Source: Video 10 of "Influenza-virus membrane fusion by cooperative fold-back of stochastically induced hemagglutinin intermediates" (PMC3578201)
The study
The authors film individual influenza virus particles attached to an artificial lipid bilayer on glass, under buffer flow, acidify the buffer, and time what each particle does. They compare wild-type and mutant forms of the viral hemagglutinin (HA).

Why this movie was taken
It is the acidified companion to Video 9, a different field of the same flow lane filmed at constant pH 7.4. Virions carry wild-type X31 HA in an otherwise Udorn background. Imaging starts about 7 min after virus attachment, and the buffer is switched to pH 5.5 with flow kept on; the switch falls just under 2 s into playback. No cells are present. Bright spots are virions labelled with the lipophilic dye R18, which is self-quenched and brightens if diluted into another membrane. Fluorescein on the bilayer gives a background that dims at low pH and marks the pH change. Single greyscale panel; the illuminated area is about 160 µm across. Playback is 10× real speed; the exact frame interval is not stated and no clock is printed.

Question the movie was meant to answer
How do the position, motion and brightness of individual virions under flow compare before and after the pH change?

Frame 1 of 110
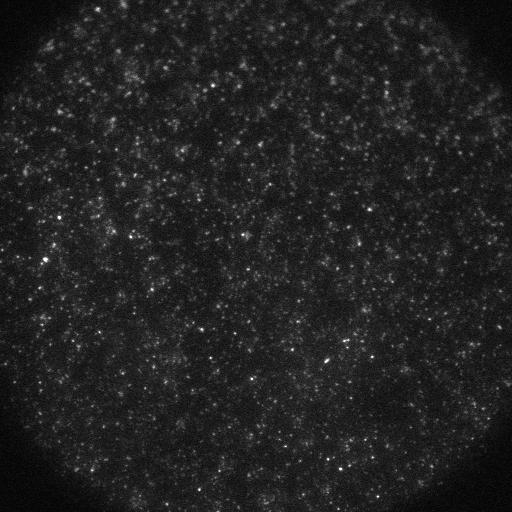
The virions sit docked on the bilayer at neutral pH, before any fusion trigger. Each carries hundreds of HA trimers whose HA1 heads normally bind sialic acid receptors; here such receptors in the bilayer probably hold the particles. Each bond is weak, so attachment depends on many at once, and as bonds break and re-form, flow can push a virion along without releasing it. From other work, acid loosens the HA1 heads and frees the HA2 fusion peptides, which insert into the target membrane. Several neighbouring trimers must then fold back together to merge the outer leaflets (hemifusion), after which a pore may open.

The pH drop therefore asks two things of each virion: does HA insertion replace sliding receptor bonds with a firm anchor, and when does R18 escape and dequench?

In this frame hundreds of virions lie as separate, mostly dim points over a faint fluorescein background, with no spreading halos of dye, as expected for R18 still quenched inside intact envelopes. The few brighter points are probably larger particles, clusters or more heavily labelled virions, though a few that have already lost dye cannot be excluded. Softer spots toward the upper edge look slightly out of focus. One frame cannot show whether the virions are moving.

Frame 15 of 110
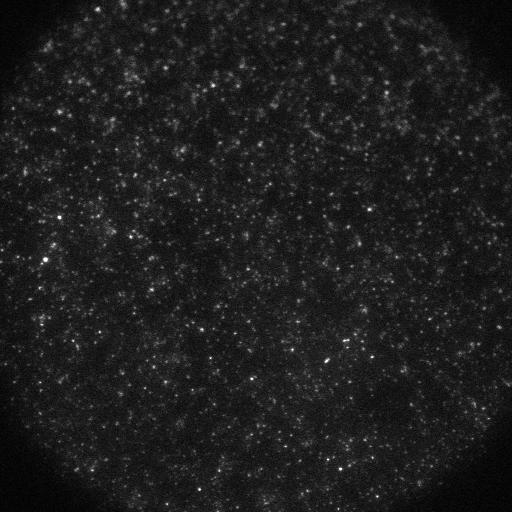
Receptor binding holds almost every virion in place at neutral pH, despite the flow. Up to about frame 13 only one or two in a hundred trackable virions drift, and 97–100% of the points present at the start, bright or ordinary, are still at their sites in frame 14. About 7 min after attachment each particle has probably built up so many HA1–sialic acid bonds that losing a few at a time does not let it move. This stillness comes before acid, so fusion peptides cannot be its cause.

The hold begins to slip only at the very end. Between frames 14 and 15 the fluorescein signal drops together across the whole field, by about a quarter of its full later fall, which marks acid reaching the bilayer. In the same step the first virions start to move: one fairly bright particle near the middle of the field leaves its dim neighbour and is gone. Its timing points to acid weakening receptor attachment rather than chance unbinding, though one frame is too short to prove it.

No virion flares or throws off a spreading halo, so R18 has not begun to escape into the bilayer.

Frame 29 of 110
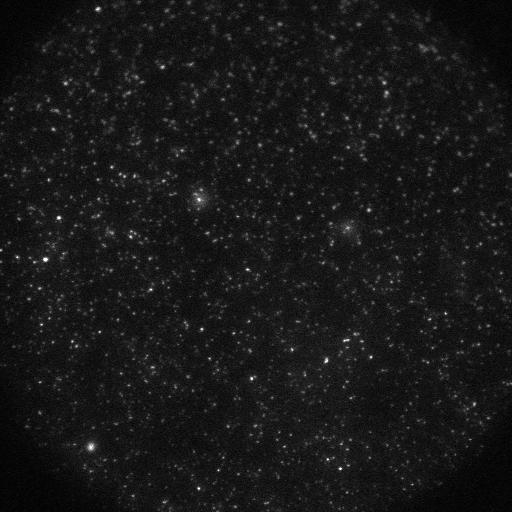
Acid first sets many virions loose; only afterwards are they caught again. As fluorescein dims across the field, half of the way by about frame 16 and nearly all by 22, virions that had been still start to slide, nearly all in the same direction, as flow would push them. Those that can be followed move about 0.3 µm per frame, typically for 2–4 µm and some farther. By frame 29 only about 40–60% of ordinary points remain at their starting sites, against almost 90% over the same span in the constant-pH companion movie; most of the very brightest never leave. Protonation probably weakens the grip of the HA1 heads before enough fusion peptides have inserted. Faster receptor cutting by neuraminidase is less likely, since an N2 enzyme was less active below pH 7 (PMC9929470).

Sliding is strongest around frames 16–20, and many sliders have stopped by frame 29 although flow continues, as expected if inserted fusion peptides now anchor them.

The first virions also hemifuse. One near the edge flares at frame 17, within about three frames of the acid, and its R18 blurs to haze almost at once. Two nearer the middle follow at frames 24–26, apparently at sites they had held throughout, and another toward the opposite edge is just flaring. Their haloes show outer-leaflet mixing, not an open pore.

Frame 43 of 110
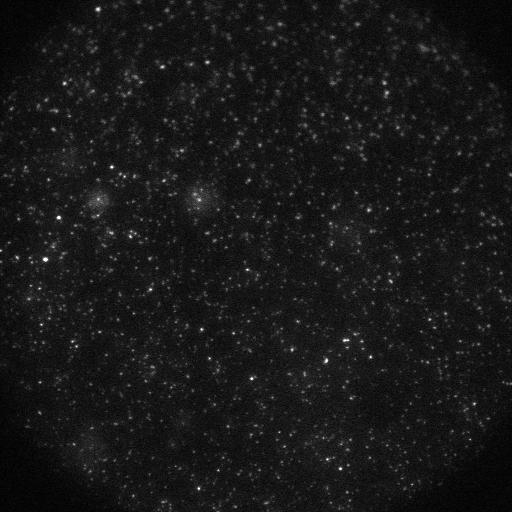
The last sliding virions are being caught, while hemifusion continues one virion at a time. Points now match from frame to frame as well as they did before acid, and over eight frames they keep their sites better than virions in the constant-pH companion movie. Receptor bonds had just failed to hold many of these particles under acid, so a new and firmer attachment is needed; inserted HA2 fusion peptides are the likely one.

There is no synchronized wave of fusion. A virion near the left edge forms a weak halo that thins away. A second, between it and the earlier central halo, then flares abruptly where a dim point probably already sat, and within a few frames becomes a wide halo around a fainter core. R18 dequenches as it escapes, then dilutes through the fluid bilayer.

Dye release differs between virions. The lower-edge flare quickly thins to haze, whereas the central virion feeds its halo throughout the interval while its core dims, probably through a narrower hemifusion connection or from a larger dye load. The remaining cores could be unescaped dye or neighbouring virions. One point toward the top brightens severalfold and stays bright without a halo, so its lipid mixing is uncertain.

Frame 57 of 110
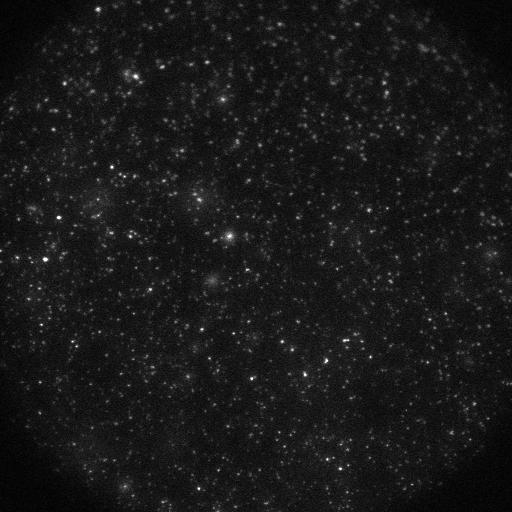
Hemifusion is speeding up: after a quiet stretch with only two weak new haloes, one near the lower edge and one toward the upper right, at least five virions release R18 late in the interval. The brightest flares below the older central halo, with a softer one beneath it that had already begun spreading; others light up toward the top and near the right and lower edges. These sites are scattered and show no sweeping front, so each virion probably keeps its own time, with the lag reflecting the wait for several inserted neighbouring HA trimers to fold back together. One burst could still be chance.

The brightest flare shows the order of steps. That virion had shifted less than 1 µm downstream after the acid arrived, then stayed fixed for nearly thirty frames before its dye escaped, so arrest came well before hemifusion.

The two older halos widen and fade as R18 dilutes through the bilayer. Sharp points persist within them, favouring unfused neighbours or trapped dye over continued rapid release.

Virtually no unfused virion now moves under flow, and most, including the brightest, have not flared. A few lower-field points brighten without halos, so their lipid mixing remains unproven.

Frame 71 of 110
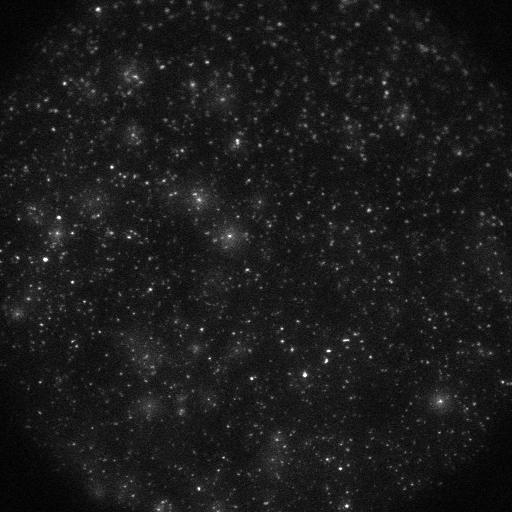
Hemifusion has become frequent: at least twenty more virions release R18 across the field, so the late burst in the previous interval was not just chance. A rate that climbs after a lag fits a multistep trigger, in which each virion probably waits for several neighbouring inserted HA trimers before they fold back together. Slow buffer exchange is a poorer explanation, because fluorescein has been low and steady since about frame 22, although it reports little about the last step toward pH 5.5. Two close neighbours left of the lower centre flare one after the other, and their dye blends into one haze. With so many scattered events, that need not mean one triggered the other.

Release still varies. One lower-field virion flares and thins to haze within a few frames, while another toward the lower right keeps a bright core inside its halo, probably through a more restricted lipid connection or from a larger dye load. Inside the oldest central halo, a sharp point brightens and renews the glow, favouring a previously unfused neighbour.

Most other virions still hold their sites under flow without flaring. About four in five of the new flare sites have held a point steadily since frame 40, so anchoring precedes hemifusion by a long wait.

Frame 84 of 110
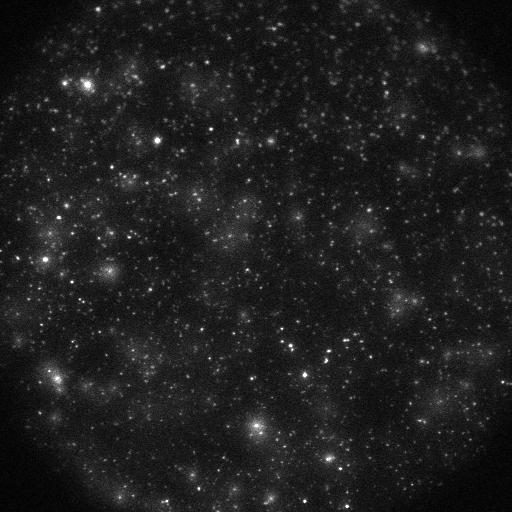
Hemifusion is accelerating further: about forty-five more virions release R18, roughly twice the previous rate, scattered across the field rather than following a front. Many unfused virions have probably now gathered enough inserted, neighbouring HA trimers to be close to folding back. Two virions near the left edge show the sequence clearly. Each first flares as a compact point where only dim particles stood, then spreads into a halo within a few frames without visibly moving downstream. Dequenching therefore begins at the docking site, and the bilayer carries the dye outward.

Release speed still differs. A virion toward the right edge turns from sharp point to haze within a few frames, while one below centre keeps a bright core as its halo grows. The lower-right virion that held its core earlier has now drained into broad haze, favouring slow release over permanently trapped dye.

Most unfused virions stay put under flow, including most of the brightest, though one bright particle on the left gains a faint halo that could come from a neighbour.

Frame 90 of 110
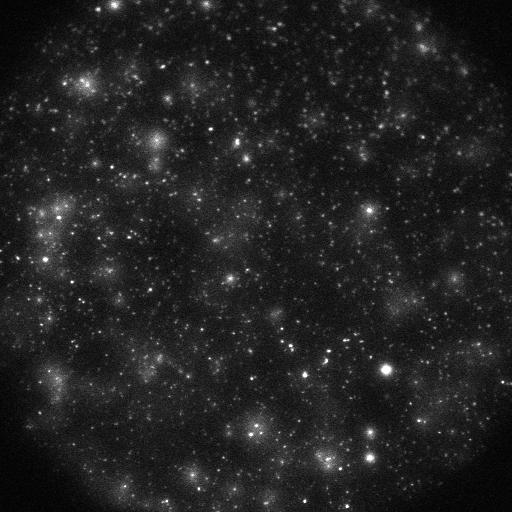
Hemifusion is still accelerating: nearly forty virions release R18 in six frames, almost twice the previous rate. They remain scattered, so more virions are probably reaching the point where enough inserted neighbouring HA trimers can fold back together.

A bright virion in the upper left shows dye escape in stages. It swells as a compact point over about three frames, then dims at its core while a halo spreads around the same site. Quenching is probably relieved as dye begins to leave, before diffusion dilutes it. Toward the lower right, one virion flares abruptly from an inconspicuous site and is still compact and brightening, which suggests a large dye load caught early. Two neighbours below it flare almost together, perhaps by chance. A virion just below centre has already thinned to haze.

Many bright particles between these events neither flare nor move under flow, so long-lasting anchoring still does not ensure prompt hemifusion.

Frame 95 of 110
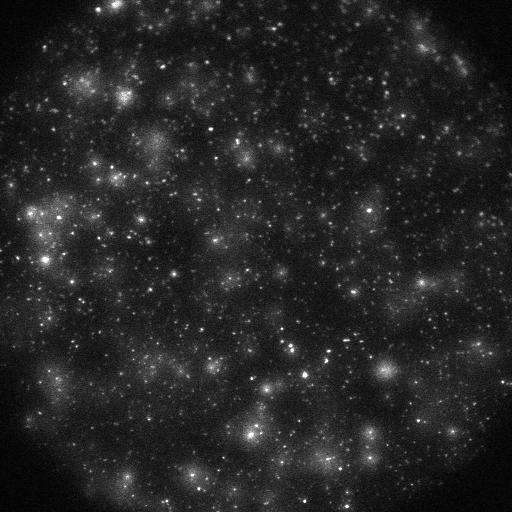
Hemifusion continues about as fast as before: nearly thirty virions release R18 in only five frames, still scattered. The pace has not risen over this short interval, but it remains far above the early rate, as a multistep wait predicts.

The dye-rich virion toward the lower right now completes its release. It stays compact and very bright for about two more frames, then its core fades into a broad halo at the same site, as R18 leaves faster than dequenching can brighten the core. Its two neighbours below also gain halos, though the lower one keeps most of its core. An upper-left virion repeats this sequence faster, appearing abruptly, peaking about a frame later and then spreading.

About three quarters of the new flare sites have held a point steadily since frame 40, so virions can stay anchored for fifty frames and remain fusion-competent, probably because they had lacked enough cooperating HA trimers. The bright left-hand particle that had held its place gains more glow, but its core does not dim and fused neighbours surround it, so its own release is unproven. Below centre, one point inside an older halo flares, again favouring a late-fusing neighbour. Other bright particles remain fixed and unfused under flow.

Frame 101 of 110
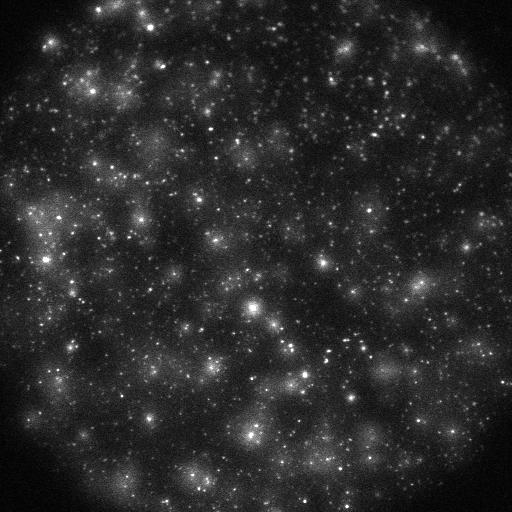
Hemifusion stays frequent and quickens slightly: about forty virions release R18 in six frames, a little above the previous rate. Crowding makes the count approximate, so the rate is close to steady at this point.

The brightest new event, just below centre, starts as a compact point at a dim site, intensifies for about two frames, then grows a halo while its core stays bright at the same site. Dequenching thus leads and dilution follows, with dye still leaving the core. A nearer-left virion has meanwhile thinned from bright point to faint haze, and the earlier dye-rich virion toward the lower right is nearly dispersed.

Several virions near the central flare also release dye, but not in order of distance: one farther away brightens at the same time as the central virion and about a frame before that virion's closest neighbour. That argues against fusion passing along the row. One very bright particle stays sharp and fixed beside a spreading flare, so fusion next door does not force it to fuse; its own HA trimers probably set the wait.

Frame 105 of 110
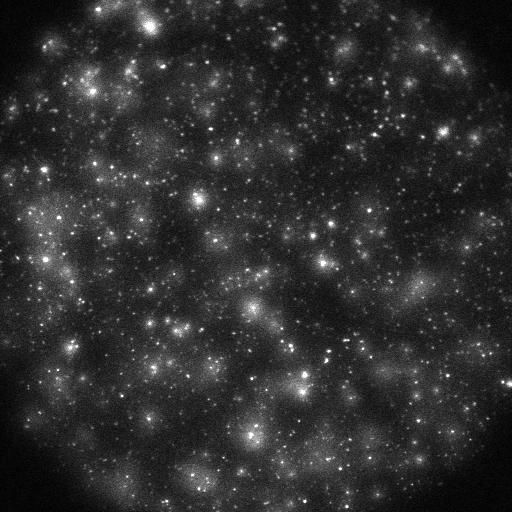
Hemifusion reaches its highest rate yet: about thirty-five virions begin releasing R18 in four frames. Crowding still makes the tally approximate, but the total dye signal across the field also climbs faster than before.

Two virions, one near the upper edge and one left of centre within the oldest halo, flare at sites where steadier points had sat for a long time. They swell over two to three frames and grow halos without leaving their sites. HA probably held them firmly well before enough neighbouring inserted trimers folded back together to merge the outer leaflets, though in the crowded halo the fusing particle may be a neighbour of the visible point. A smaller event near the left edge runs faster, from abrupt point to diffuse haze in about three frames, which suggests a smaller dye load or a wider lipid connection.

Several neighbours left of the lower centre brighten within about two frames of each other. Chance could explain this at such a high rate, though a shared local condition is possible. The central flare's core begins to dim as its halo spreads, while many unfused virions still hold against flow.

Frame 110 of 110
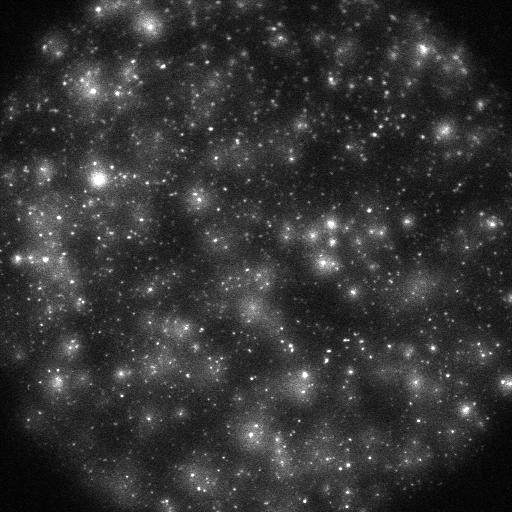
Hemifusion is still at or above its fastest rate as the movie ends: about fifty more virions begin releasing R18 in five frames, still scattered. The largest event, in the upper left, saturates within about two frames, then widens in place with its core still bright. A weaker release had already occurred at or beside this site some fourteen frames earlier, so either two virions sit close together or one released its dye in two steps. Toward the left edge, a virion that had just flared loses its compact core into a halo over about five frames.

Right of centre, two virions that lit up together a frame or two earlier diverge: one spreads and dims while the other brightens and gains a halo, and a third flares beside them later. Their HA trimers probably complete fold-back independently, though a shared local condition is possible.

Many sharp virions remain fixed under flow; more than 95% of the points present at frame 40 still mark their sites, against about 75–80% over the same span in the constant-pH companion movie. Overall, virions held still at neutral pH are set sliding by acid, then caught more firmly than before, and only then mix lipids one by one at their anchored sites. R18 cannot show whether pores opened.

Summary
Influenza virions first dock through many weak HA–receptor bonds. Acid then frees HA2 fusion peptides to grip the bilayer, and neighbouring trimers fold back together to merge outer leaflets (mechanism known from other work; PMC4755761). The frame interval is unstated, so I give frame numbers; if the fluorescein drop at frames 14–15 is the stated switch, a frame is about 1.3 s.

In frames 1–14 nearly all virions stay still. Fluorescein then falls across the whole field, nearly completely by frame 22, and many virions begin to slide together with the flow, fastest around frames 16–20. They stop again by about frames 35–40. The first hemifusion comes at frame 17, but events stay sparse to about frame 50, then quicken: from below one per frame to about 1.5–2 (frames 57–71), 3.5 (71–84), 6 (84–95), 7 (95–101) and 8–10 (101–110). Typically R18 brightens in place, then spreads and dilutes through the bilayer. Roughly a quarter of the points seen at frame 40 have fused by frame 110. R18 reports lipid mixing, not pore opening.

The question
Position and motion change in two steps. Before acid (frames 1–14), 97–100% of points keep their sites and only 1–2% of trackable virions drift. On acidification, motion rises instead of falling: traceable virions slide about 0.3 µm per frame, usually for 2–4 µm, and by frame 29 only about 40–60% of ordinary points are at their original sites, although most of the brightest never move. The same span at constant pH 7.4 (Video 9) keeps almost 90%, so acid is the likely cause. Virions then arrest: from frame 40 to the end more than 95% of points stay occupied, against about 75–80% in Video 9. Brightness changes after acid: virions flare one by one and release haloes of R18. From frame 57 on, about 55–80% of flare sites per interval had held a point since frame 40, against 20–25% at random sites nearby. Arrest therefore comes before most hemifusion, consistent with fusion-peptide insertion. Crowding and the loss of the fastest particles make the sliding fraction and speed approximate.

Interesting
1. Acid releases virions before it anchors them. HA1 heads may lose their receptor grip before enough fusion peptides insert; neuraminidase seems less likely, since an N2 enzyme was less active below pH 7 (PMC9929470), and a change in flow at the buffer switch is not excluded. I am confident of the release, unsure of the cause. Test: repeat with a neuraminidase inhibitor, with a neutral-to-neutral buffer switch, and with HA that cannot be cleaved.

2. The hemifusion rate climbs long after fluorescein has levelled off, so slow buffer exchange is probably not the main reason, though fluorescein is insensitive near pH 5.5. A wait for several HA trimers fits; simulations favour about three neighbours for X31 (PMC4755761). I am confident of the rise, less of its cause. Test: fit single-virion lag times, measured from local fluorescein loss, across several pH values and with some HA inactivated.

3. Many virions anchor early but fuse late, or not by the end, even beside a flaring neighbour. They may lack enough active neighbouring trimers; other work infers that more than half of the HAs do not take part (PMC4755761). Non-viral aggregates are possible too. Dye release also varies, from haze within a few frames to a core that stays bright, through connection width, dye load or an overlapping neighbour. Persistence and variation are clear; the causes are guesses. Test: film sparse virions longer and faster, add a content dye to time pore opening, and image the same particles by correlative electron microscopy.

